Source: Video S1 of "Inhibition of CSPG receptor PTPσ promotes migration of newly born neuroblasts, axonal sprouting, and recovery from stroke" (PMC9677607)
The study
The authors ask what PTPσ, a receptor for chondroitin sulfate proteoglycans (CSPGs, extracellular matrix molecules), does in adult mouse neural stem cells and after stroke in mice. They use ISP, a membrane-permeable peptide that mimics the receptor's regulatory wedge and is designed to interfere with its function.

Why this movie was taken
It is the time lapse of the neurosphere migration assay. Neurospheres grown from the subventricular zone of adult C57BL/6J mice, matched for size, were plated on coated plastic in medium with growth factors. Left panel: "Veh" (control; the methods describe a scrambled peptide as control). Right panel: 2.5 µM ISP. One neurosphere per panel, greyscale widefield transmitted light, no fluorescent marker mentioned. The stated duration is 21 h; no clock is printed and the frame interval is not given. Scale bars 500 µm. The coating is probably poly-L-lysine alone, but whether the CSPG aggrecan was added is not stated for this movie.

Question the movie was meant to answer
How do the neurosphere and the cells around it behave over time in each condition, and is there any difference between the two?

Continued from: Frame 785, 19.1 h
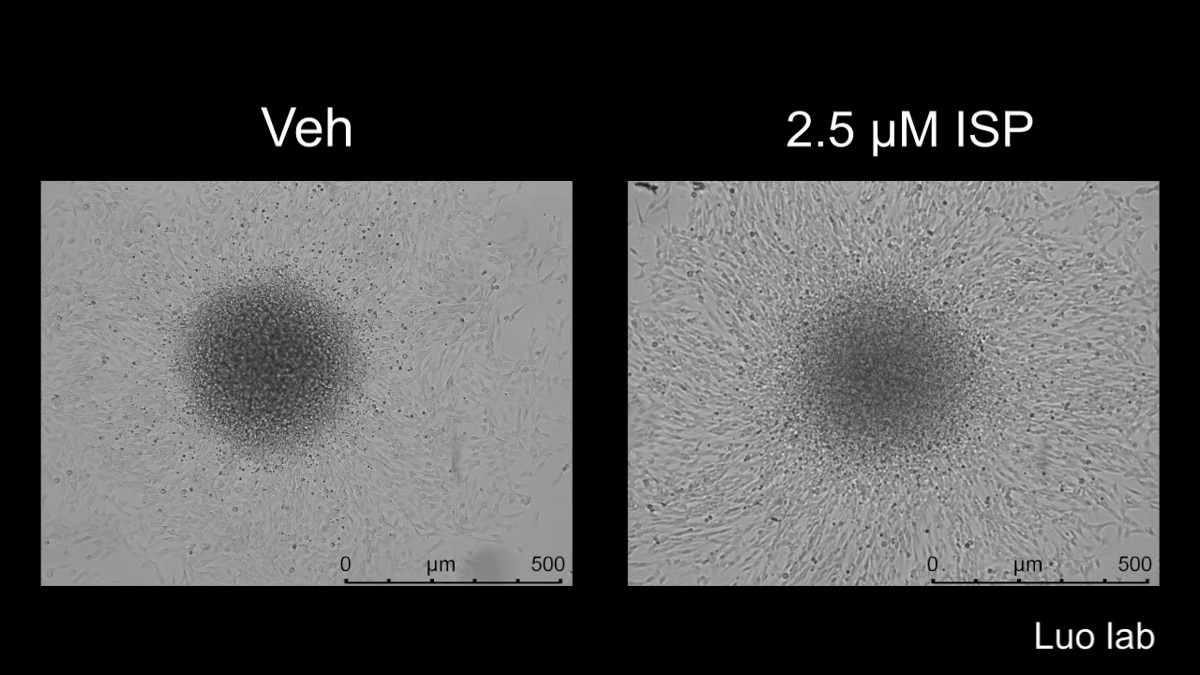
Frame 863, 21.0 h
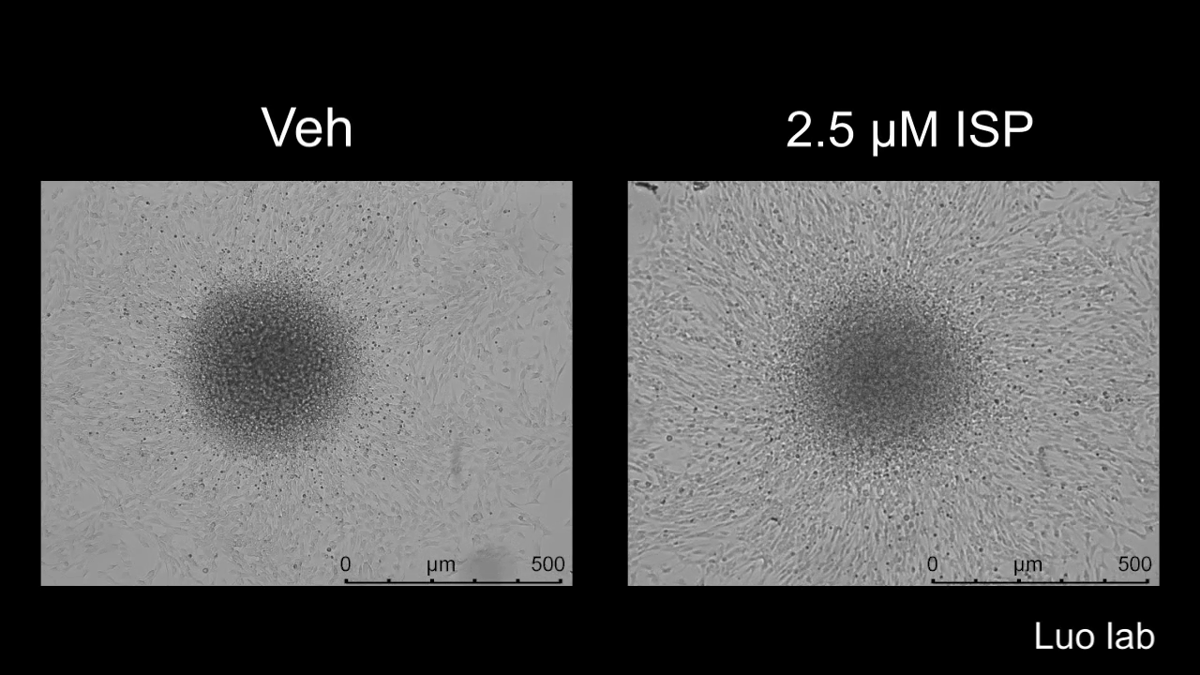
Both outgrowths have become nearly continuous cell layers across the field, while the mounds no longer spread. ISP cells have closed most of the remaining peripheral gaps and stay long and closely packed. Most still point outward, but in places far from the mound streams bend, probably as crowded cells align with neighbours rather than heading for free space. Control cells have also covered most of the once-open flank, in a fainter, less ordered layer. Cells still round up and split in both. The control mound stays darker at about 420 µm; the ISP mound is paler and has drawn in to about 440 µm, some 15 µm below its earlier maximum, perhaps because cells keep leaving a rim no longer replenished. Small dense rounded cells increase only slightly.

Over 21 h, both spheres released migrating, dividing cells, but the ISP sphere covered the plate 2–4 h sooner through most of the movie, flattened more and made a more aligned outgrowth. The lag alone could be a head start; the flatter mound and the order that the control never reached are harder to explain that way. They fit relief of a PTPσ restraint on exit or adhesion, more than a sustained gain in crawling speed. The initial head start, unmeasured division rates and one sphere per condition leave the mechanism unproven.

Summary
Each neurosphere is a cohesive reservoir of adult neural stem cells and progenitors. Cells touching the plate gain traction, elongate and crawl out, and the sphere flattens as they probably pull its base outward. Both spheres were about 320 µm wide at 0 h and had already begun releasing cells, the ISP sphere more. By 3.9 h the ISP sphere had slumped to about 400 µm and fed crowded radial streams, while the control kept a dark rim, about 355 µm wide, with sparser, thinner cells around it. By 11.2 h widening had slowed in both, near 400 µm in the control and 455 µm with ISP. Migration continued, with neighbours probably aligning cells in dense streams while leaders separated. Cells in both outgrowths divided: they rounded up, split and sent out two spreading daughters, in ISP from about 2 h and in the control by about 4.6 h. By 16.5 h ISP cells left the field on most sides and control cells approached the edge of the last free flank. At 21.0 h both layers were nearly continuous, the control mound near 420 µm and the ISP mound, slightly drawn in, near 440 µm.

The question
Partly answered. Both spheres shed migrating, dividing cells, flatten and surround themselves with a cell layer. The ISP sphere differs visibly: it has a denser corona at 0 h, a wider, softer-edged mound at 3.9 h, covers the plate 2–4 h sooner through most of the movie, and makes a more radially ordered outgrowth. Its front gained more in the first 2 h, but from 0.6 to 11 h the flank fronts averaged about 26–31 µm/h with ISP and 22–28 µm/h in the control, so speed differs little. A head start could explain the coverage lag. It explains less well why the control, at similar coverage, keeps a narrower, darker mound and never reaches the same order. However, the difference precedes the first frame, there is one sphere per condition, control cells have lower contrast, and neither PTPσ activity nor division rate is measured, so the movie cannot establish that ISP acts through PTPσ.

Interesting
1. Mound spreading nearly stops after about 11 h while cells keep covering the plate, and the ISP mound then narrows by about 15 µm. ISP may shift the balance between cohesion and substrate adhesion. The plateau is fairly certain, the small narrowing less so because the edge is blurred, and the cause is a guess. Confocal side views, with cadherin or integrin blocked, would test it in replicate spheres.

2. ISP cells form straighter radial streams, whereas control cells are radial mainly near the mound. Crowding, contact guidance or matrix left by leaders could align them. The order is clear; whether it exceeds what density alone gives is uncertain. Tracking labelled cells at matched densities, with and without enzymatic CSPG removal, would separate these.

3. Two kinds of rounded cell appear in both outgrowths. Ring-like cells split in two within about an hour and are almost certainly mitotic. Small dense cells stay compact for hours and increase through most of the movie; they are probably dead or shed. Whether either rate differs between conditions is unknown. EdU or phospho-histone H3 staining with a live death dye would show how far ISP's denser outgrowth comes from division or survival rather than exit.

